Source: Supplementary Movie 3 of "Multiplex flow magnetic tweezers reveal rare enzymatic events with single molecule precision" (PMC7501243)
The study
The authors build flow magnetic tweezers, which track many bead-tethered DNA molecules at once under lateral flow and rotating magnets, and use them to study E. coli DNA gyrase, a topoisomerase that changes DNA supercoiling using ATP. Purified components, no cells.

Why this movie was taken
It shows one representative molecule through a gyrase experiment. A DNA of about 21 kb (contour length 6.8 µm) joins the glass to a 1 µm magnetic bead, imaged in dark field through a 7x lens. Flow pulls the bead sideways, so its position reports projected DNA length. Flow is reversed and the magnets turned to test the tether, then gyrase is added. Positive rotation overwinds DNA, negative underwinds it. Plots fill in on the right: flow rate (µl/min), magnet rotation (turns) and DNA extension (µm), against an axis of 0 to 1500 (unit not printed, probably seconds). The left side probably shows the bead, as described for the companion movie. Text labels appear at times. Whether drug was present is not stated.

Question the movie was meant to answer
How do the bead position and DNA extension change during the manipulations and after gyrase is added?

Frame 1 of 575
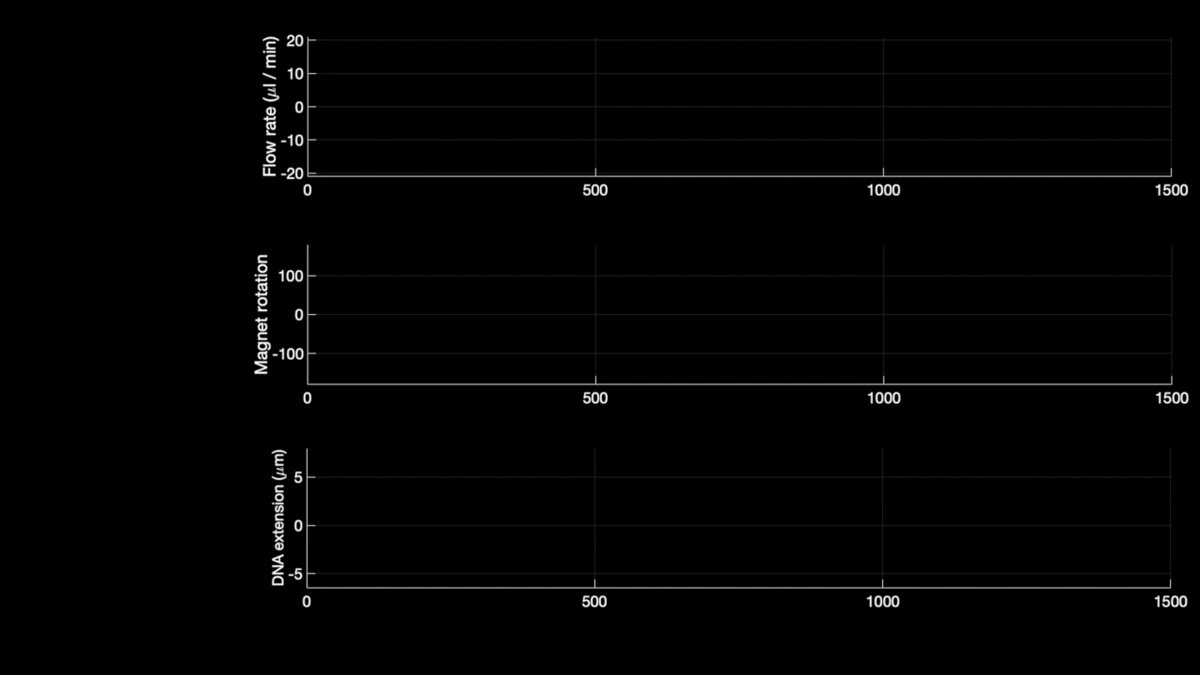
The system is a single DNA molecule of about 21 kb, fixed to the glass at one end and to a 1 µm magnetic bead at the other. Flow drags on the bead and stretches the DNA, so reversing the flow should swing the bead to the other side of its anchor, which is why the extension axis runs to both signs. If both strands are intact and each end is held against swivelling, turning the magnets changes the linking number. Relaxed DNA of this length has roughly 2,000 helical turns, so 100 magnet turns shift supercoiling density by about 0.05. At low tension either sign of twist should coil the DNA into plectonemes and pull the bead toward its anchor; at higher tension, underwound DNA can melt instead and stay extended.

From other work, gyrase wraps DNA in a positive crossing, cuts one segment and passes another through it, lowering the linking number by two per ATP-driven cycle. It should therefore first relax an overwound tether, lengthening it, and may then underwind and shorten it.

None of this has begun on screen: the flow, rotation and extension plots hold no data and no bead is visible, so the tether's length, twist and integrity are still unknown.

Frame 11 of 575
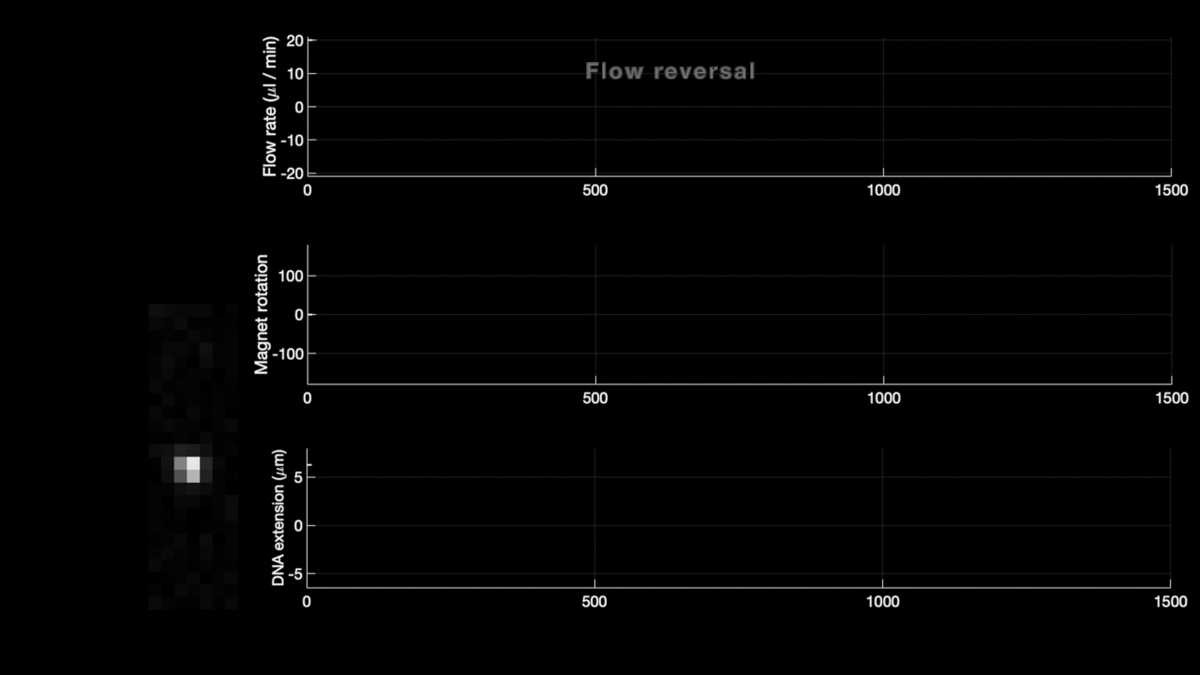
The flow is holding the DNA almost fully stretched: the first extension reading is about +6.3 µm, roughly 93% of the 6.8 µm contour length, with magnet rotation at zero. Stretching DNA this far means straightening nearly all its thermal bends, which from the known elasticity of DNA takes a few piconewtons, if the reading is purely DNA length without a contribution from the bead. An extension this close to full length argues against large plectonemes or a bead stuck near its anchor. It cannot show whether the DNA is nicked, because without added twist nicked and intact molecules stretch alike.

The bead is now visible and stays in one place; its brightening is the movie fading in. The "Flow reversal" label announces the tether test, but the bead has not yet swung across its anchor, so attachment at a single fixed point is still untested.

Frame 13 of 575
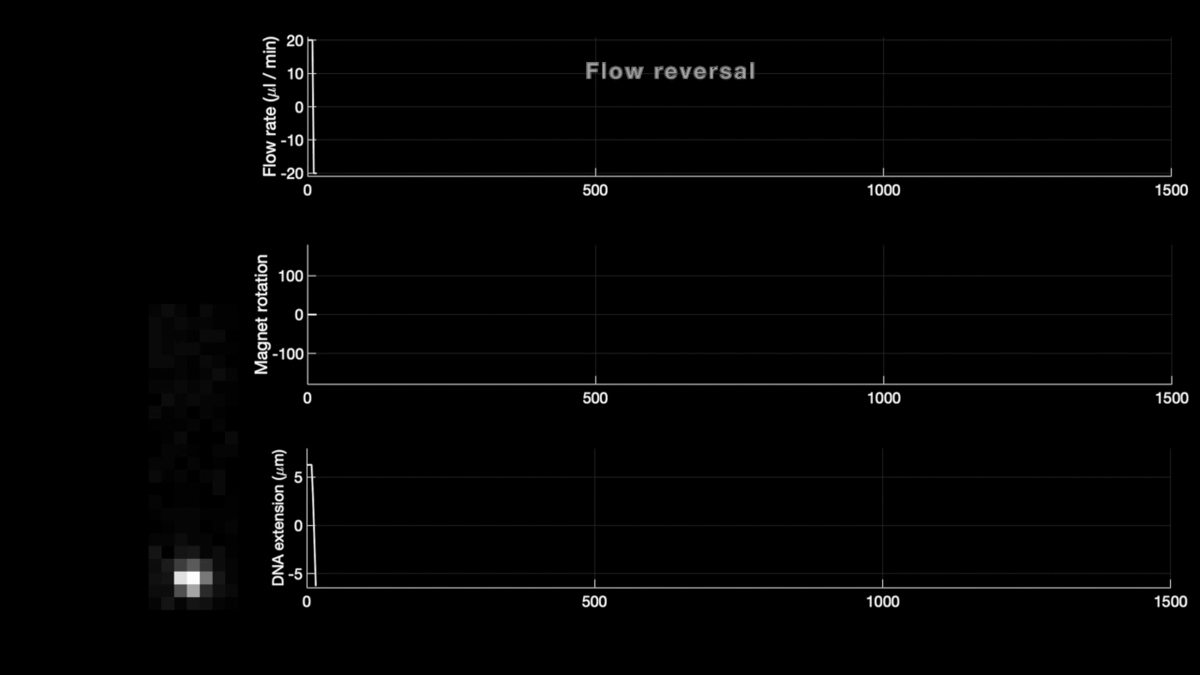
The DNA has swung across its anchor and been stretched again on the other side, as a single freely pivoting tether should. As flow switches from +20 to −20 µl/min, the bead crosses to the opposite side and extension goes from about +6.3 to about −6.3 µm, where the sign gives direction. The drag reverses, so the molecule presumably goes slack as the bead passes the anchor, then straightens again. The crossing is too brief here to resolve its speed or path.

The full swing, about 12.6 µm, is close to the 13.6 µm limit of twice the contour length. This argues against a bead stuck to the glass or a tether shortened by a second attachment point. The swing is stronger evidence than the matching ± values, because zero was probably set at the midpoint. Two DNAs anchored close together could still behave this way. Magnet rotation remains at zero, so whether the DNA is nicked or can hold twist is still untested.

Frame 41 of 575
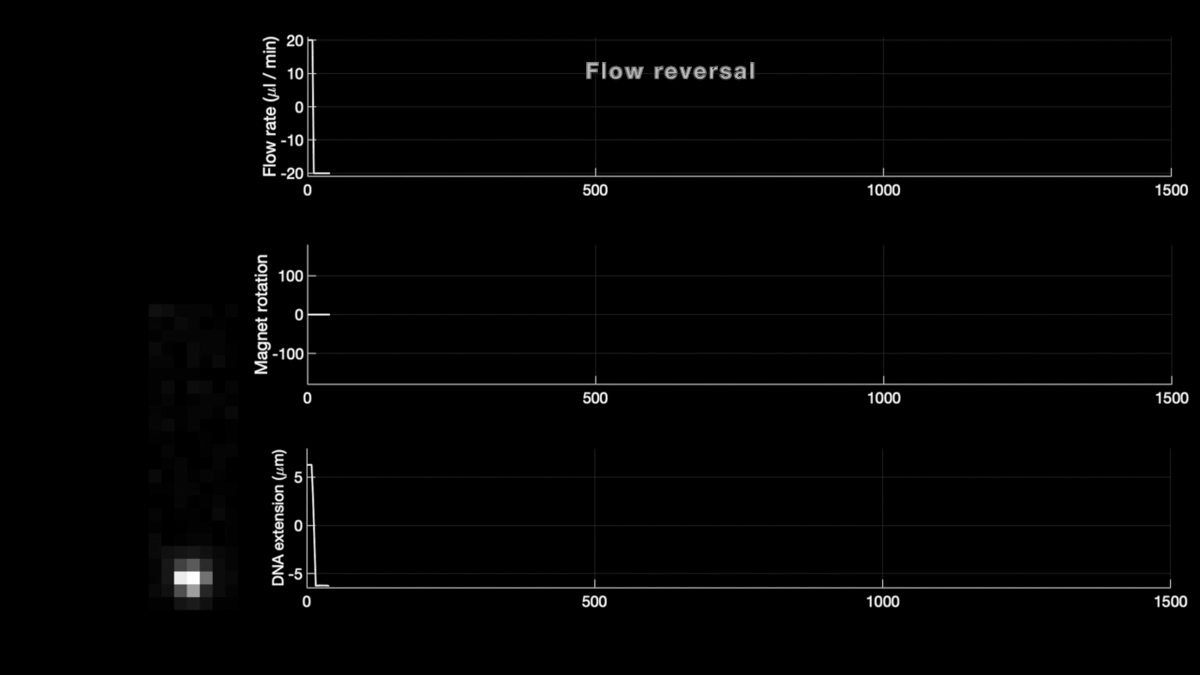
The DNA did not visibly change: it stays pulled out on the new side of its anchor, with extension flat near −6.3 µm for roughly 25 axis units (probably seconds) while flow holds at −20 µl/min. Drag on the bead is balanced by the elastic pull of a nearly straight molecule, and thermal bending and bead jitter are too small at this tension to show at this resolution.

The steady reading argues against slow peeling of the DNA from the glass, slippage at either attachment or gradual loss of a second tether, any of which could let the bead creep or jump downstream. Both end attachments therefore hold under this load. Magnet rotation is still zero, so this plateau serves as the untwisted, full-length baseline at this flow and says nothing yet about nicks or whether the ends can resist swivelling.

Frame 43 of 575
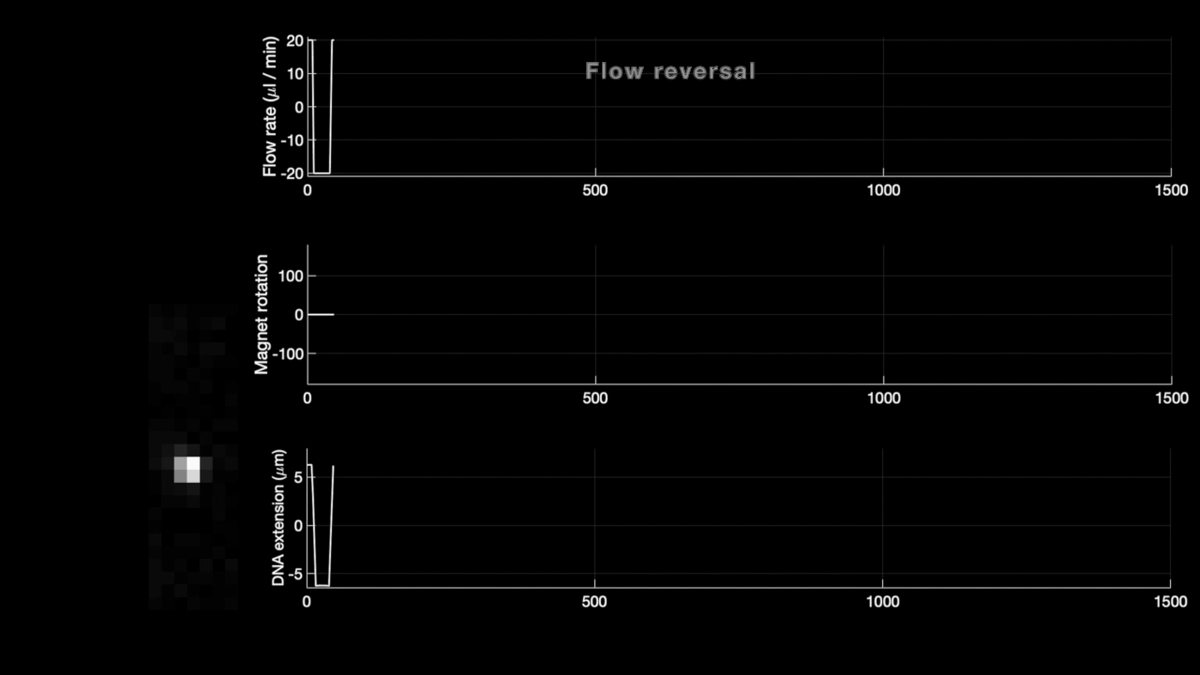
The DNA has been released, carried back over its anchor and stretched out again on its original side as flow returns from −20 to +20 µl/min. Extension rises from about −6.3 µm through zero to about +6.2 µm within roughly 8 axis units. The bead image changes sides in a single step, with no view of the bead near the anchor, and the plotted line through zero is straight. The DNA presumably goes slack and coils by thermal motion before drag straightens it again, but that middle state is not resolved. The crossing also cannot be timed well enough to separate the flow's reversal from the DNA's own relaxation.

Returning to nearly the starting length shows that the stretch is reversible, with no sign of slippage at either end or new sticking to the glass. Rotation remains at zero, so a nick or a closely spaced second tether is still possible.

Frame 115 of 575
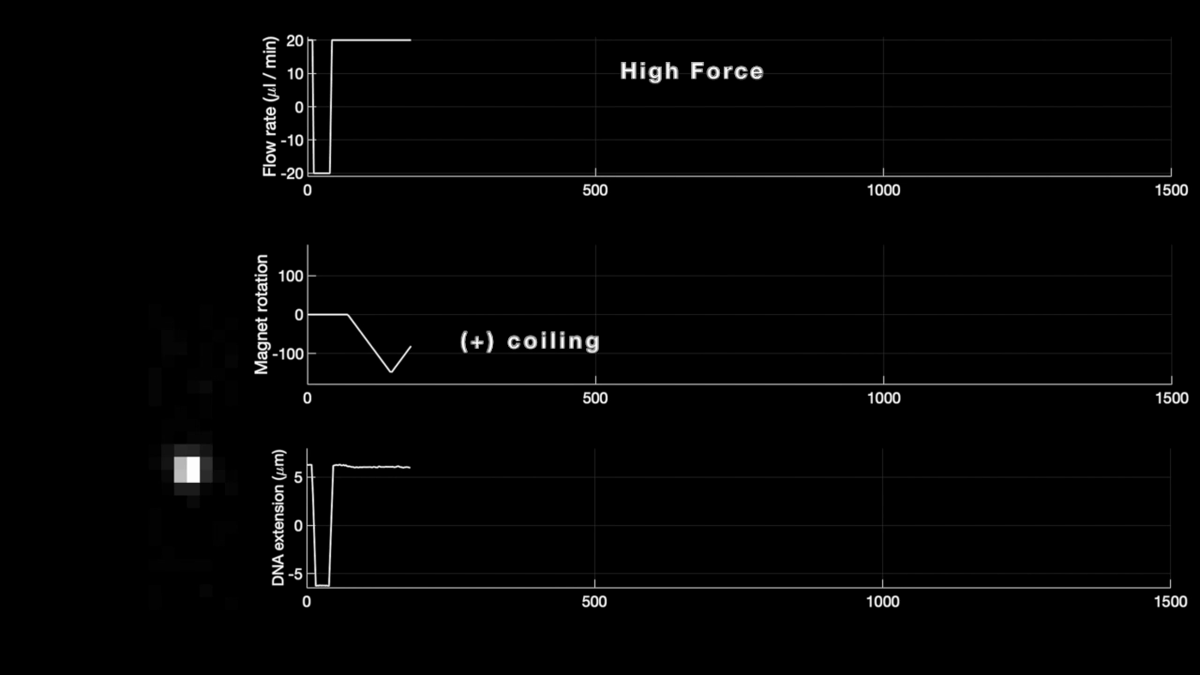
The DNA is being underwound and then partly rewound while flow keeps it under high tension, and it stays almost fully extended. From about 70 on the axis the magnets turn to about −150 at roughly two turns per unit, then reverse and reach about −80. Despite the "(+) coiling" label, any intact tether would still be net underwound; so far the positive rotation only removes negative turns.

If both strands hold twist, −150 turns is a supercoiling density near −0.075. Plectonemes taking up that many turns should shorten the DNA by micrometres, but extension only slips from about 6.2 to 6.0–6.1 µm. From other work, underwound DNA at this tension melts locally instead, absorbing the turns with little shortening. A nicked or swivelling tether would look the same, so overwinding past zero is the informative test.

The small decline begins near the start of rotation but levels off early and does not recover on reversal, so it does not track turns; a slight shift in bead position or pull is possible.

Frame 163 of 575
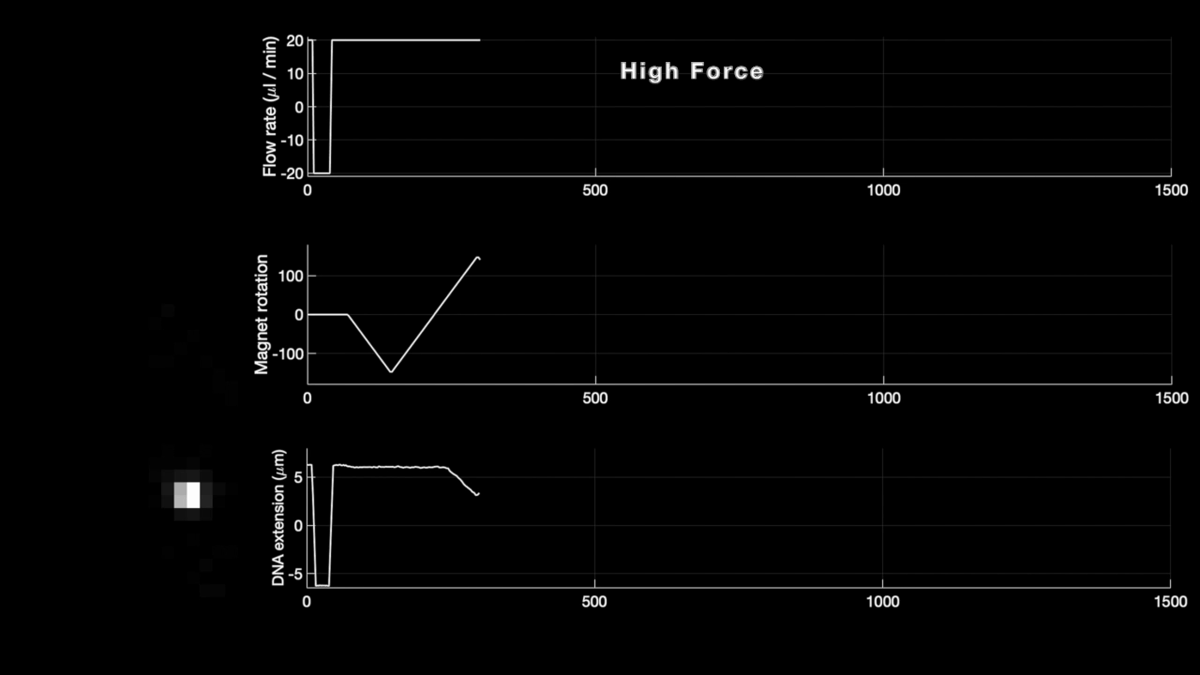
The DNA has been overwound past its relaxed state and buckles into positive plectonemes, showing that it holds twist. Extension stays near 6.0 µm as rotation climbs from −80 through zero to about +45 turns. It then falls almost linearly to about 3.1 µm near +150, and the bead moves toward its anchor while flow stays at +20 µl/min. Before buckling, the duplex probably stores turns as twist. Once torque is high enough, each further turn feeds roughly 28 nm of DNA into plectonemes, leaving about half the molecule straight.

Because −150 turns caused almost no shortening, this asymmetry settles the earlier doubt: a nicked tether would ignore both signs, and two DNAs would braid and shorten with either. The tether is therefore a single, torsionally constrained duplex, and local melting becomes the likely sink for the negative turns.

Rotation has just begun to reverse and extension turns up slightly, as expected if plectonemes unwind, but the change is still small. Magnet rotation explains all this without gyrase.

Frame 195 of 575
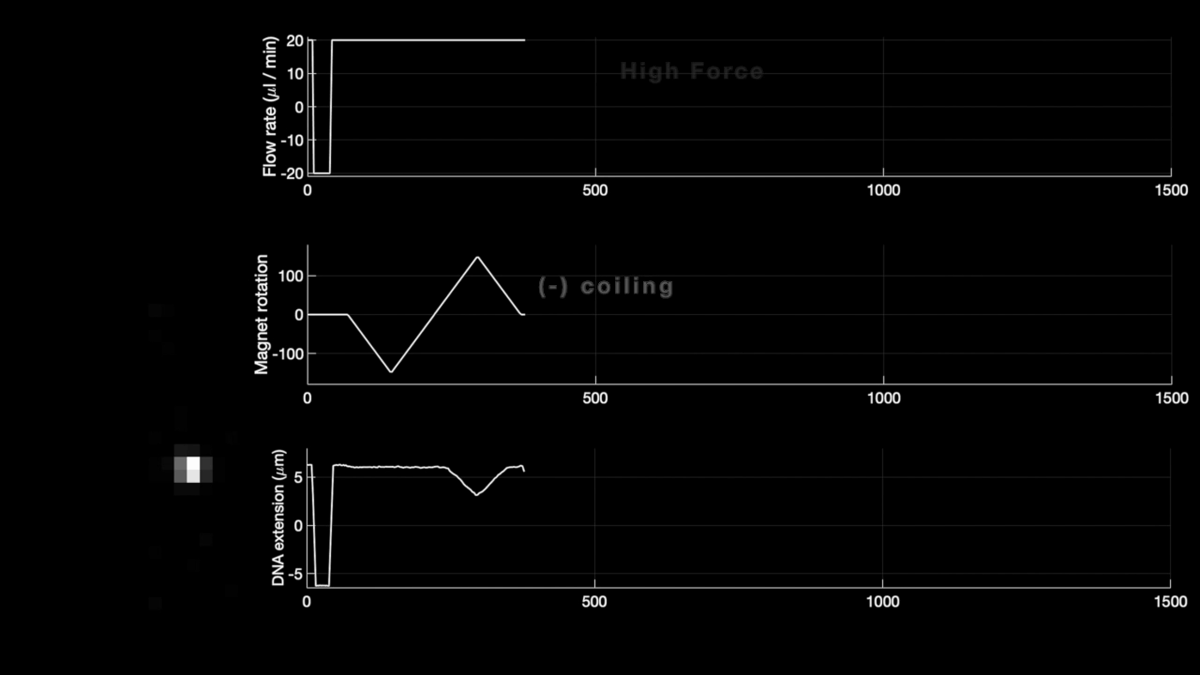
The DNA unwinds its positive plectonemes and returns to nearly full length. As the magnets turn from +150 back to zero, the bead moves away from its anchor and extension climbs from about 3.1 to 6.1 µm. It levels off near +45 turns, close to where buckling began, and regains length at about the same 28–30 nm per turn. Below that point, the remaining positive turns presumably sit as twist in the straight duplex and drain away with little change in length.

This near-mirror recovery means few turns were lost: a slipping attachment or a strand break would have let the DNA lengthen earlier in the rewind. Despite the "(-) coiling" label, negative rotation here only removes overwinding, leaving the molecule about relaxed.

At the very end extension dips to about 5.6 µm with rotation at zero, so plectonemes are an unlikely cause. The "High Force" label is fading, so tension is probably starting to drop, although plotted flow still reads +20 µl/min.

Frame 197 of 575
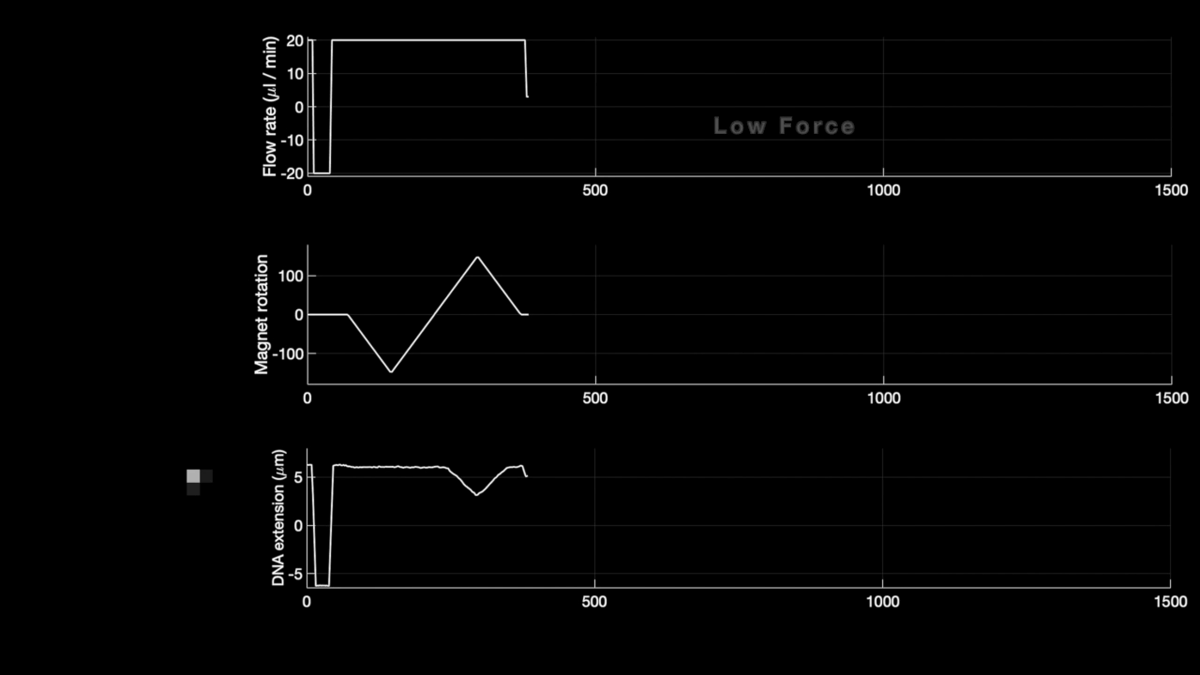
The DNA slackens into a less stretched, more thermally bent state because flow drops from +20 to about +3 µl/min, which confirms that the dip in the last note came from falling tension. Extension settles near 5.1 µm, about 75% of contour length, with magnet rotation at zero. From known DNA elasticity, going from about 6.1 to 5.1 µm corresponds to a fall from roughly 2 pN to about 0.4 pN. That is close to the sevenfold cut in flow, so bending alone can account for the shortening without plectonemes.

The bead's image also weakens and shifts slightly. It may be leaving focus as weaker drag lets the magnets lift it, which would tilt the DNA and reduce its projected length a little, but a display transition could also dim it.

At this tension, underwound DNA should coil more readily than melt, so negative turns should now shorten it. From other work, low tension also favours gyrase's DNA wrapping; nothing here shows that gyrase is present yet.

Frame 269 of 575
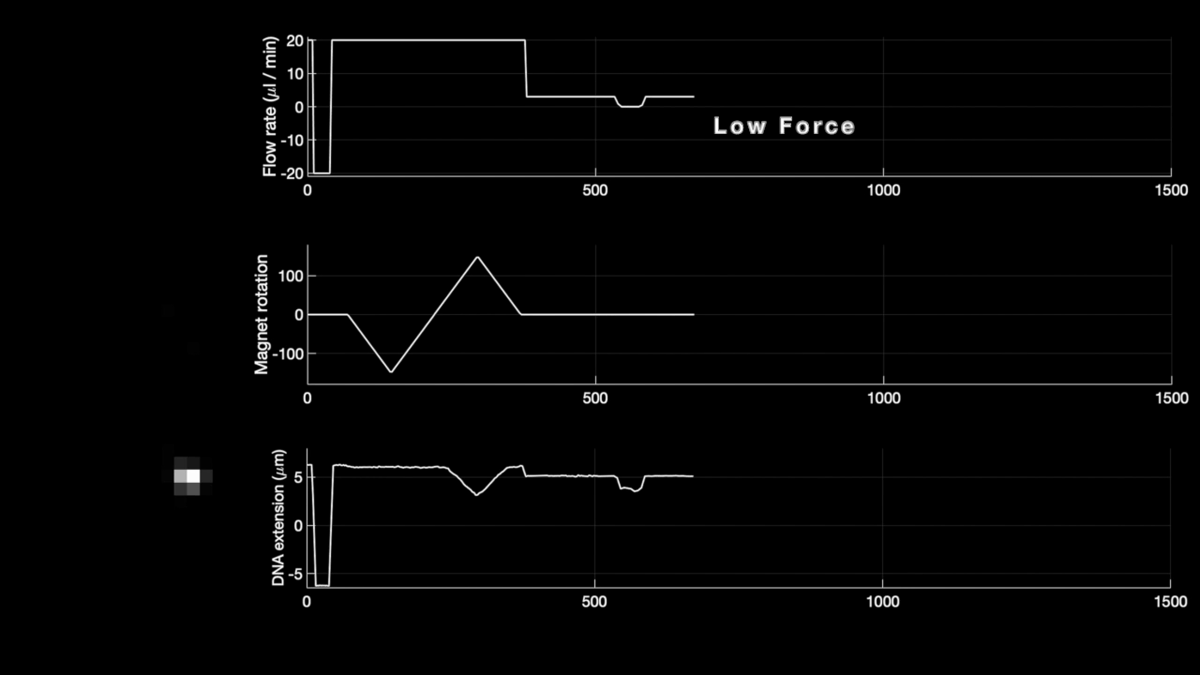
The DNA stays relaxed and flexible, then slackens briefly and stretches again as the flow pauses. Extension holds near 5.1 µm at +3 µl/min until about 535, drops to about 3.9 and drifts to 3.5 µm while plotted flow is zero, then returns to 5.1 µm once flow resumes near 585. Rotation stays at zero, so lower drag and greater thermal bending explain the dip better than plectonemes.

The molecule does not collapse onto its anchor: from known DNA elasticity, 3.5 µm needs about 0.1 pN. Residual flow or a sideways magnetic pull probably supplies it; the slow drift favours draining flow.

The pause may mark a solution change, perhaps to gyrase, but no label says so. The flat trace afterwards shows no net supercoiling so far. The bead brightens around the pause and stays bright at the same extension, so its earlier dimming was not a reliable sign of magnetic lift.

